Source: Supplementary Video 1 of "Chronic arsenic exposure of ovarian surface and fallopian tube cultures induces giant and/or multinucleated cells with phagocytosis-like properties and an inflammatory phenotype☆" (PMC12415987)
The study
The authors expose matched human cultures from the ovarian surface (OCE1) and fallopian tube (FNE1) of one postmenopausal donor, immortalised with hTERT, to a low dose of arsenic for weeks, and compare them with vehicle-treated cells.

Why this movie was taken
It is part of the real-time imaging of chronically exposed cultures; other videos show vehicle controls and FNE1 cells. Here OCE1 cells are in 1 µM sodium arsenite (about 75 ppb), between weeks 3 and 4 of exposure. Green is GFP, carried by the hTERT vector; red is Cytotox Red, a dye that enters cells with compromised membranes. Single panel, Incucyte ZOOM, 10x, one image every 30 min. The printed clock runs from day 10, 1:00 (about 3.5 weeks of exposure) to day 14, 17:00 (week 4). Scale bar 300 µm; field 1.70 x 1.27 mm. Some frames in the file are repeats. The white circle was added by the authors to mark a cell.

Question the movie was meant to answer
How do OCE1 cells under chronic arsenic look and behave over several days, including their shape, membrane integrity and any contacts with one another?

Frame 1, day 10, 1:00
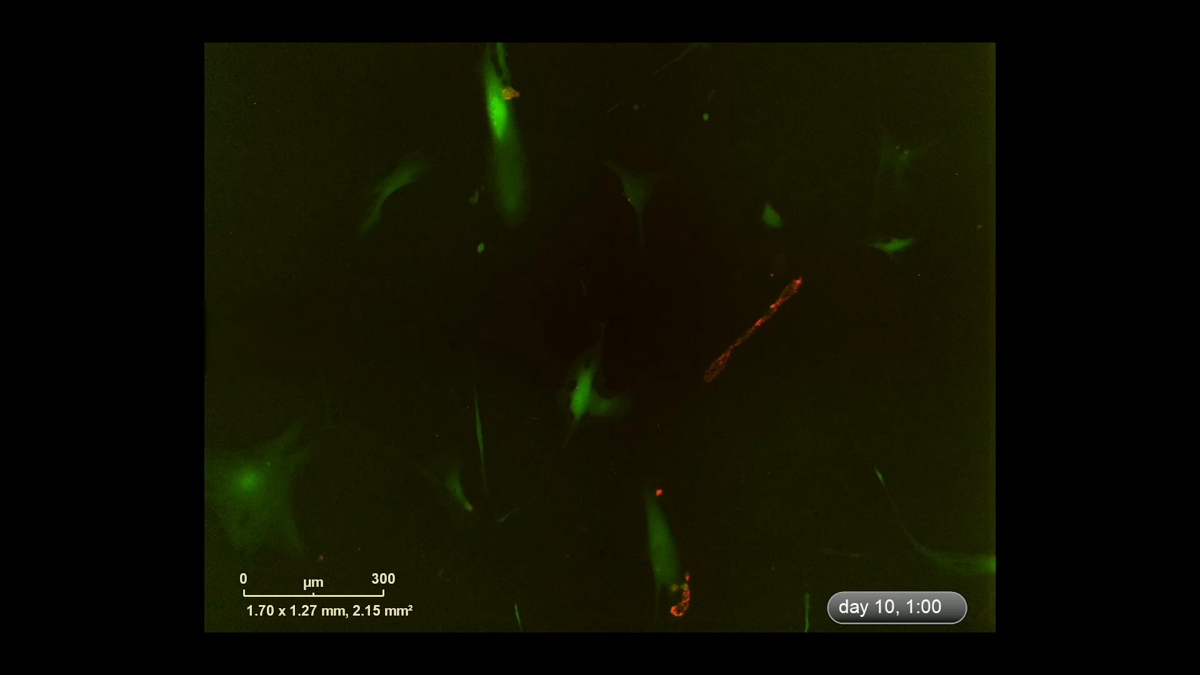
Ovarian surface epithelium is the single mesothelial-type layer covering the ovary. In other work its cells form cobblestone sheets but readily shift to a fibroblast-like, motile shape, for instance in sparse culture or during wound repair. In OCE1, hTERT maintains telomeres, which does not by itself protect against stress-induced arrest or death. Trivalent arsenite binds protein thiols, raises oxidative stress and impairs DNA repair. The movie asks how cells that have survived weeks of it behave, with GFP outlining cells that retain cytoplasm and Cytotox Red reporting lost membrane integrity.

At about 3.5 weeks the survivors are sparse and variable, with no visible epithelial sheet, though GFP-poor cells could be missed. Some are thin spindles, several send out long processes, and others are very large: one is spread over 200 µm and another is nearly 400 µm long. Such enlargement could reflect senescence or polyploidy, but shape alone cannot say.

Most GFP-bearing cells exclude the dye. A granular, rod-like body nearly 300 µm long takes it up and lacks GFP, probably a dying cell or remnant whose cytosolic GFP has leaked out. A smaller curled one lies against the end of an intact cell; one frame cannot tell attachment, engulfment or chance contact.

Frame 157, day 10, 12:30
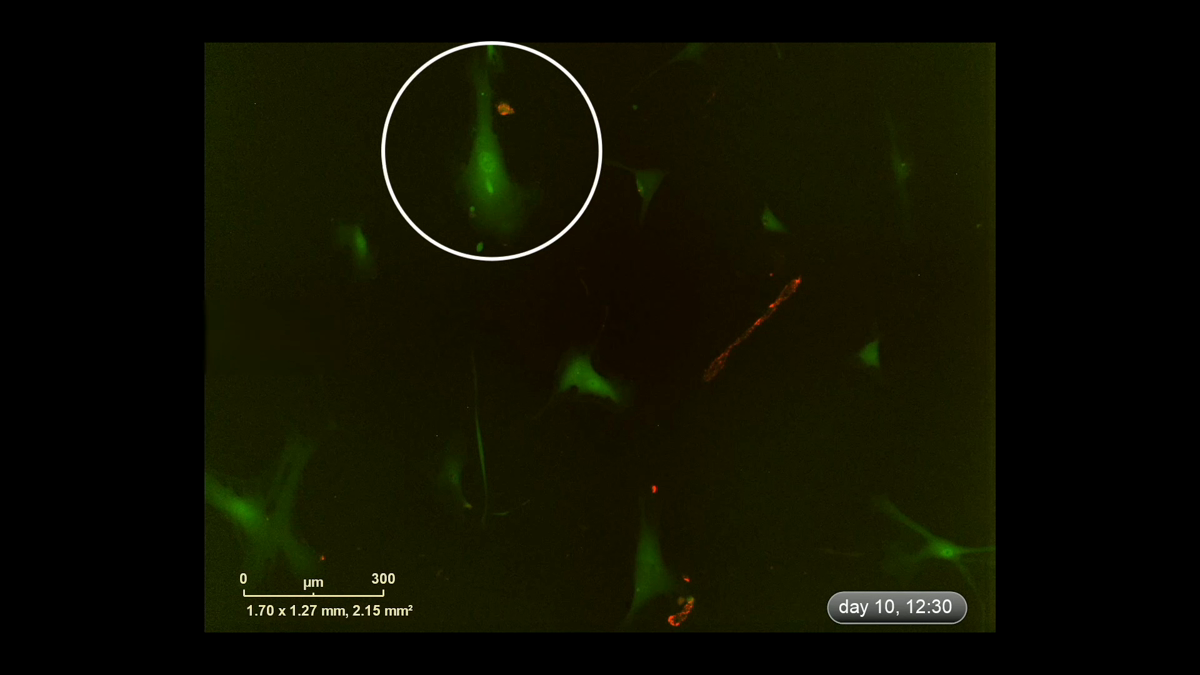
The surviving cells are alive and motile: in 11.5 hours most change shape or move, so weeks of arsenite have not stopped their actin and adhesion machinery. A small cell travels over 200 µm at about 20 µm/h, and a branched cell crawls in from the edge of the field. The largest spread cell divides its lamella into separate arms, probably through uneven retraction.

A detached, spherical GFP-bright cell about 40 µm across drifts into view at 3:00, rests against the central branched cell from 4:00 to 7:30 and is gone by 8:00. Its retained GFP and lack of obvious dye suggest an intact membrane, so a cell can leave the substrate without lysing; the contact leads to no visible uptake.

The circled giant shifts its bright cell body about 100 µm toward its broadening end while the other end thins, which suggests a lamella pulling the body forward. A ring about 40 µm wide becomes clear inside, with a bright spot beside it. It could be an enlarged nucleus, which would fit polyploidy, or an internalised or overlying cell. The dye-positive clump beside it stays outside.

The rod-like body is immobile and unchanged, supporting a dead remnant, and no new large dye-positive cell appears.

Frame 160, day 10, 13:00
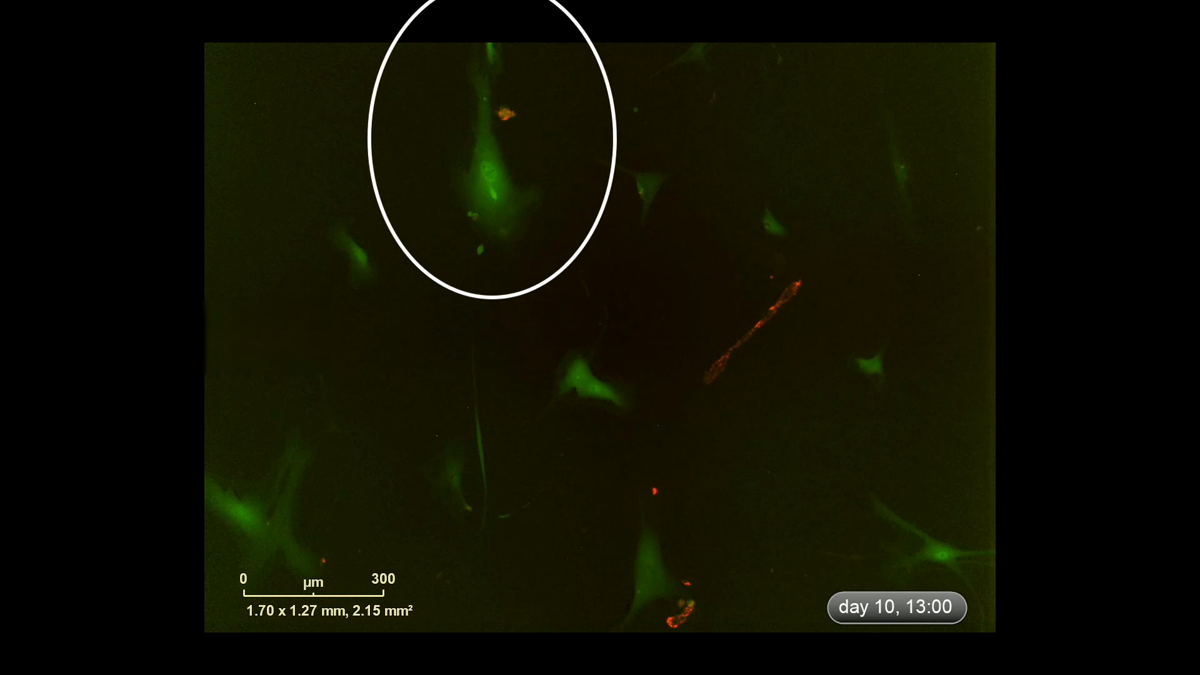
Motility in these survivors comes partly in short steps. Dead remnants also shift slightly in register, by about 5-10 µm, so only larger movements count. Beyond that, the small cell nearest the giant carries its bright body roughly 25 µm in half an hour and turns a broad, hooked end into a narrow tail. A small cell on the far side of the field advances about 20 µm and becomes multi-pointed. This fits actin-driven protrusion followed by contraction and rear release, and exceeds the earlier 20 µm/h average.

In the circled giant, the ring moves only about 10 µm toward the broad front, and the elongated bright spot keeps nearly the same place beside it. Their shared movement favours internal structures, such as a nucleus, but does not exclude an internalised cell. Its lamella loses its smooth outline, leaving a side projection, probably through local retraction. GFP is retained and no new dye uptake appears, so this remodelling is not accompanied by detectable membrane failure.

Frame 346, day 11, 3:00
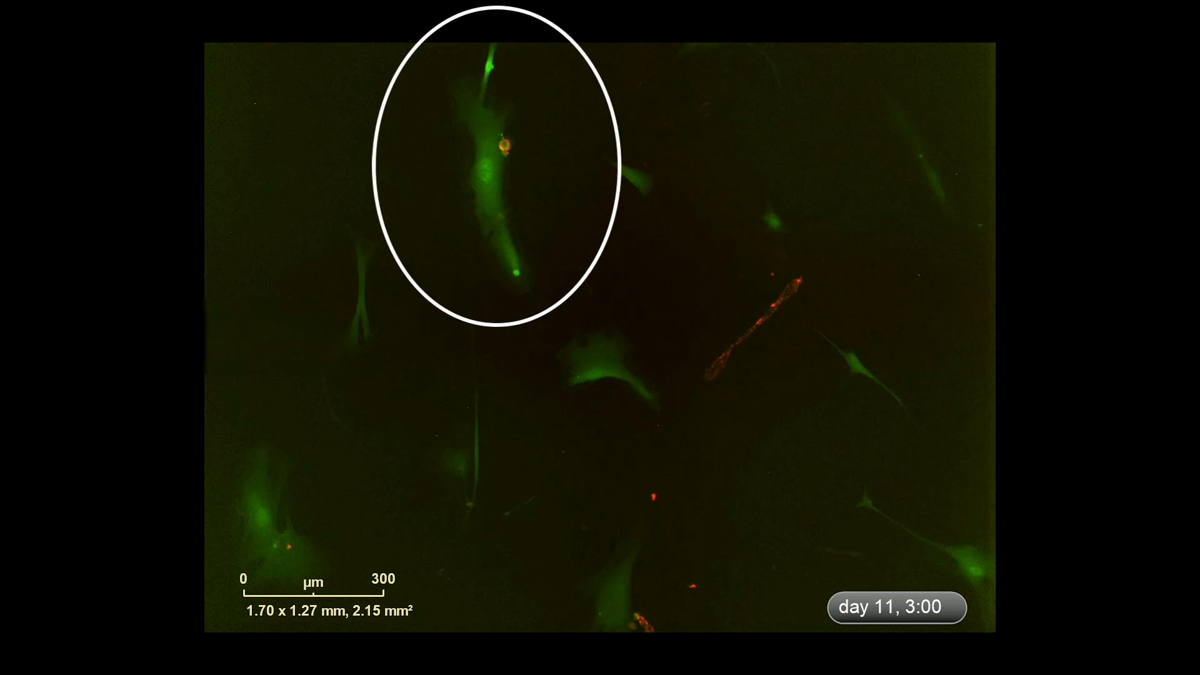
The circled giant takes in a small piece of debris while it reverses polarity. A granular cluster beside it slips under or onto its lamella by 13:30, meets the bright body by 17:00, and from 18:00 sits in a dark, GFP-poor pocket that rides with the body. By day 11, 0:00 only a faint ring remains, which fits phagocytosis-like uptake and shrinkage, although a surface fold is possible.

The clear ring rides forward with the cell body by roughly 40 µm until about 20:00, then back as the former tail broadens into a lamella; such consistent travel strengthens the nucleus reading. The bright streak beside it vanishes by 15:00. The old front narrows into a long arm, although its temporarily separate appearance leaves an underlying second cell possible.

Living cells also bind and haul dead material. A GFP-bright particle is picked up at about 22:00 and rides at the arm's tip, and the curled dye-positive remnant shifts about 85 µm with its neighbour while the isolated rod stays put. The giant now touches the dye-positive clump.

Two small cells stretch into spindles about 250 µm long, so shape remains plastic. No division or new dye-positive cell is evident.

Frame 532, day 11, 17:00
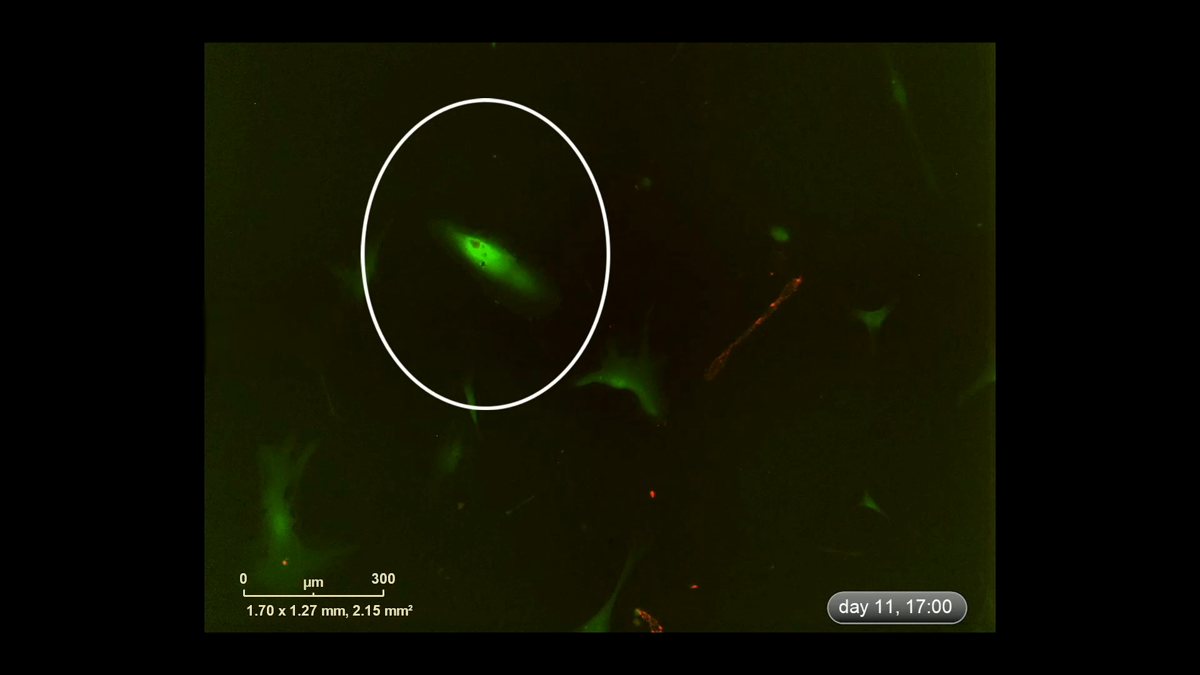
The circled giant takes in the dye-positive dead clump. A GFP-rich rim rises around the clump at its flank by 6:30, the clump crosses to the midline by 7:30, and by 10:00 it lies in a sharp, GFP-free cavity 30-40 µm wide, ringed by bright cytoplasm. An object merely resting on top should not displace cytosolic GFP, so engulfment is the best reading, probably by an actin-driven phagocytic cup. The dye holds steady until about 10:30, then mostly fades by 14:30, and several smaller holes appear by 17:00; this suggests breakdown of the cargo, though quenching or masking is possible. The giant keeps its GFP, shortens to under 300 µm and crawls on; its brightening probably reflects cytoplasm concentrating in a thicker body.

A bright process at the field edge stays there as the giant withdraws, so it belonged to another cell, whereas the giant's own narrow arm broadens and remains continuous with it. The particle at that arm's tip disappears by 7:30, lost or taken in.

Nearby, a wedge-shaped cell rounds up by 5:00 and is a GFP-bright sphere at 6:30. By 7:00 a faint body with traces of GFP and dye remains at the same spot, so it probably lysed rather than floated away.

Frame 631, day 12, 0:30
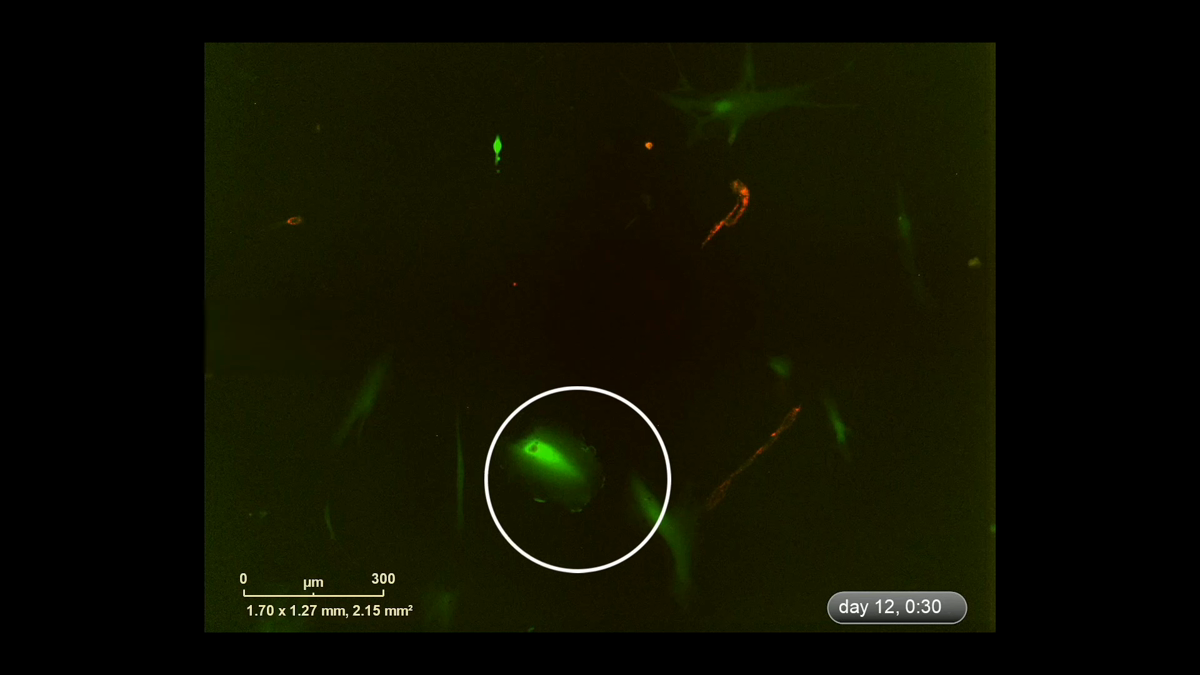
The giant keeps crawling after engulfing the dead material, covering about 200 µm in 7.5 h measured against the fixed dead rod. The whole field jumped about 260 µm between 21:30 and 22:30, so that part is not migration. Its bright body trails a broad, thin lamella edged by bright crescents, probably actin-driven ruffles, though blebs are possible. Several round holes at 18:00 shrink or merge, leaving mainly one cavity at the rear. That fits vacuoles maturing around digested cargo. With GFP retained and no overt dye uptake, the cell apparently tolerates its meal.

A small neighbour races about 170 µm to the giant's flank by 19:30, then stretches into a spindle without being engulfed. The branched cell gathers its arms into a tapered body.

The jump carries the earlier curled remnant and its neighbour out of view and brings in a broad, many-armed cell. A different, larger curled dye-positive remnant is absent at 22:30 and settled by 23:00, and a small dye-positive ring is now in view too. These are probably loose debris moved when the plate was handled, rather than new deaths in the field.

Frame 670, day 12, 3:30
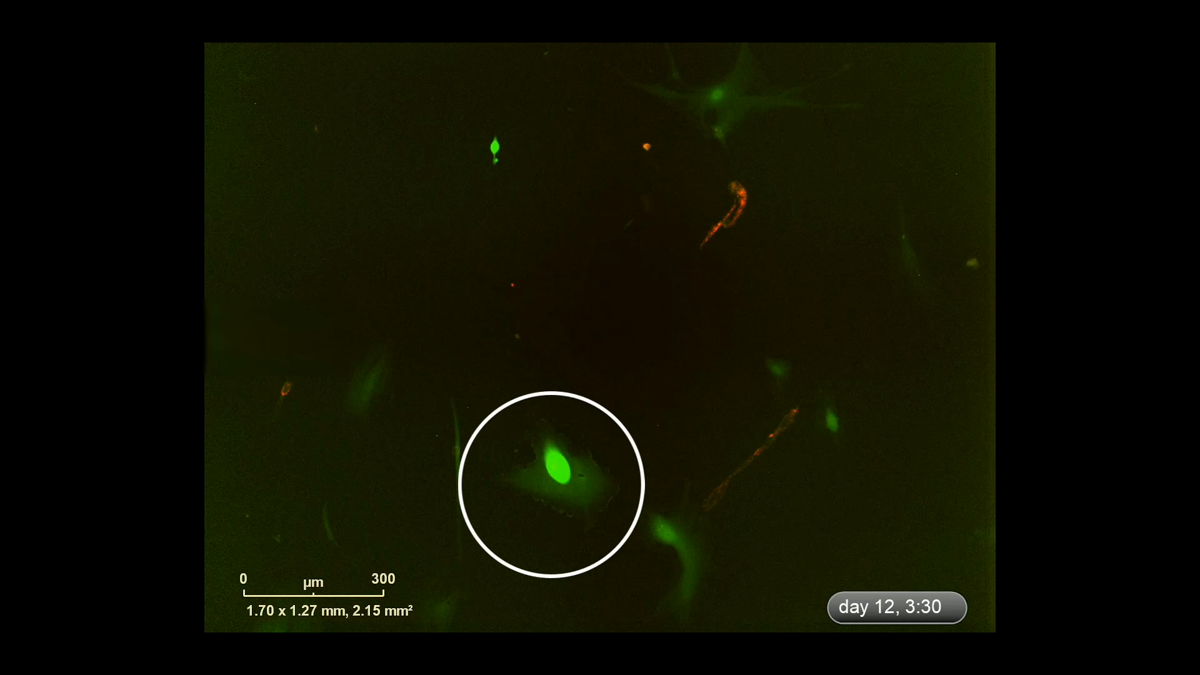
The circled giant reorganises abruptly. Until 1:30 its bright body still holds the round cavity and blends into the lamella; half an hour later it is a smooth, GFP-filled oval about 80 by 50 µm, sharply set off from a dim, ruffle-edged skirt spread all round. The large cavity is no longer visible, about 16 h after the clump was enclosed, and only a small dark gap remains in the skirt, so the vacuole may have emptied, collapsed or been masked by thicker cytoplasm. The oval then changes shape and turns by 3:30 while the skirt's margin becomes angular, probably through local retraction.

Contraction of the giant's thick central cytoplasm could explain this. But such a sharp border also fits a separate, rounded GFP-bearing cell on or inside a flat one, so my single-cell reading is less secure. Neither part shows dye uptake.

The adjacent tapered cell pulls back its near end by roughly 100 µm, and a smaller cell beyond the dead rod shortens by about half. The dye-positive ring drifts over 300 µm, supporting loose debris.

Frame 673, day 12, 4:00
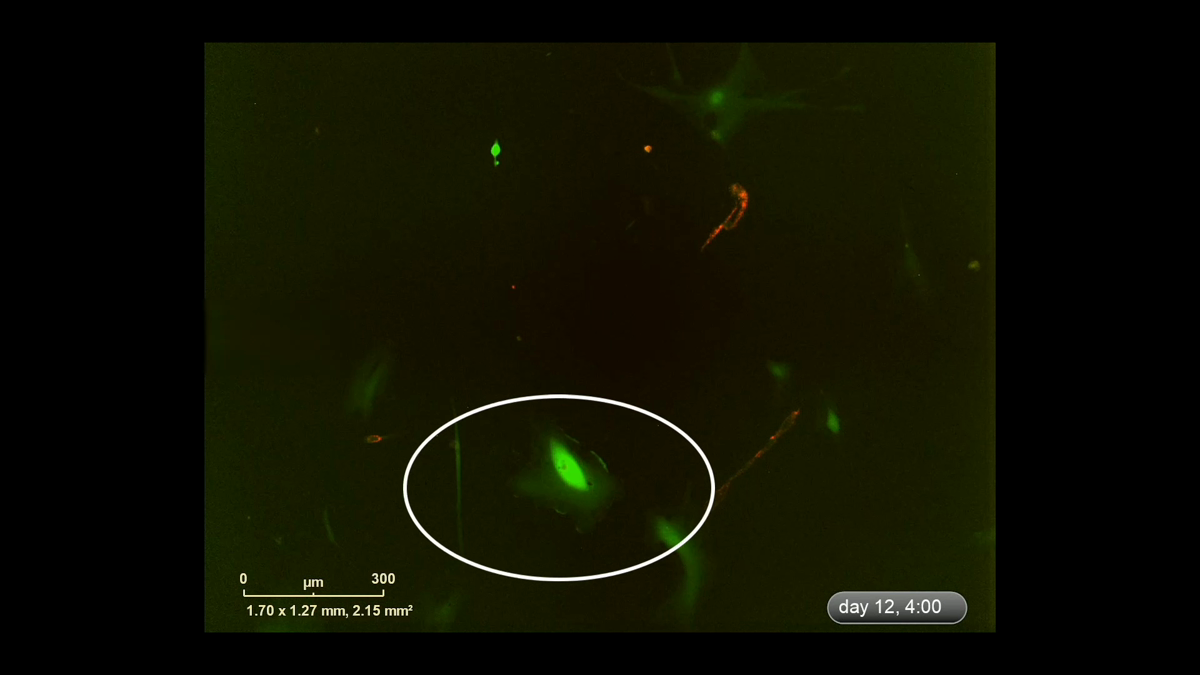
The giant's rounded central body re-elongates within half an hour. The smooth oval becomes a pointed leaf-shaped body about 140 µm long and little changed in width, lying roughly along the same axis. The rounding is therefore reversible, unlike the collapse expected of a dying cell, and neither part shows dye uptake.

Small dark spots reappear inside the bright body, probably vacuoles or residual cargo that thicker cytoplasm had masked. That slightly favours one cell contracting and relaxing, but a separate cell respreading on or inside a flat one fits equally well. An abortive attempt at mitosis is another possibility, though no division or chromosomes are visible.

The dim skirt stays attached, and bright curved rims appear at its margin, probably actin-driven ruffles as it re-extends. The adjacent tapered cell remains apart from the giant and hardly changes. The dye-positive ring travels roughly 200 µm, too fast for crawling, so it is drifting debris.

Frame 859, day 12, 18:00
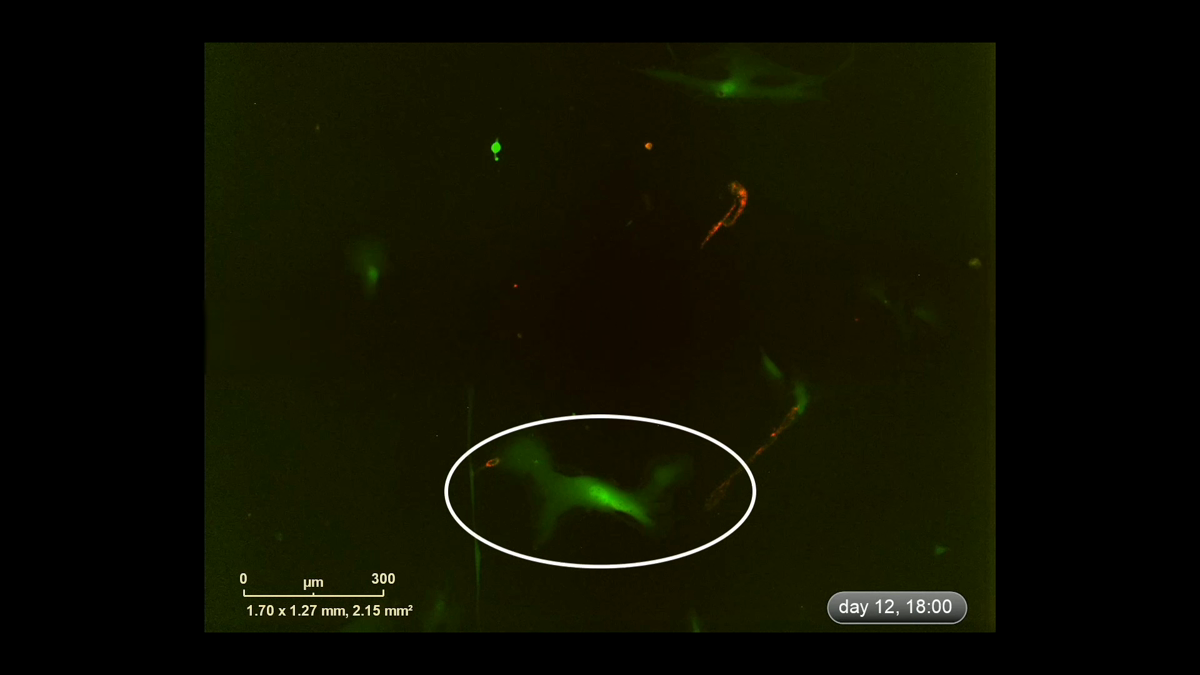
The circled giant spends most of a morning contracted, then respreads as one continuous cell. After half an hour of relaxation, the bright body is a compact oval again by 4:30 and stays so through 11:30, while the skirt sends out arms on both sides. From about 12:30 the oval lengthens, and by 15:30 it has flattened and dimmed, blending into a brighter lamella about 400 µm across. This fits GFP-filled cytoplasm flowing outward as central actomyosin tension relaxes and favours a single cell, although fusion would also mix GFP. Hours with a spread skirt and no daughters argue against ordinary mitosis. No dye uptake appears.

The thin spindle on the giant's other side captures the drifting dye-positive ring. It compacts with the ring on it at 6:00-7:00, and by 13:00 a thin strand about 45 µm long tethers the ring to it, so contact has become attachment without engulfment. After compacting again at 12:30, this spindle draws out to over 400 µm with two GFP-rich swellings, one cell stretching or two lying end to end.

The tapered neighbour crawls out of view. A small living cell crawls about 70 µm to the dead rod's tip, but engulfment is not evident.

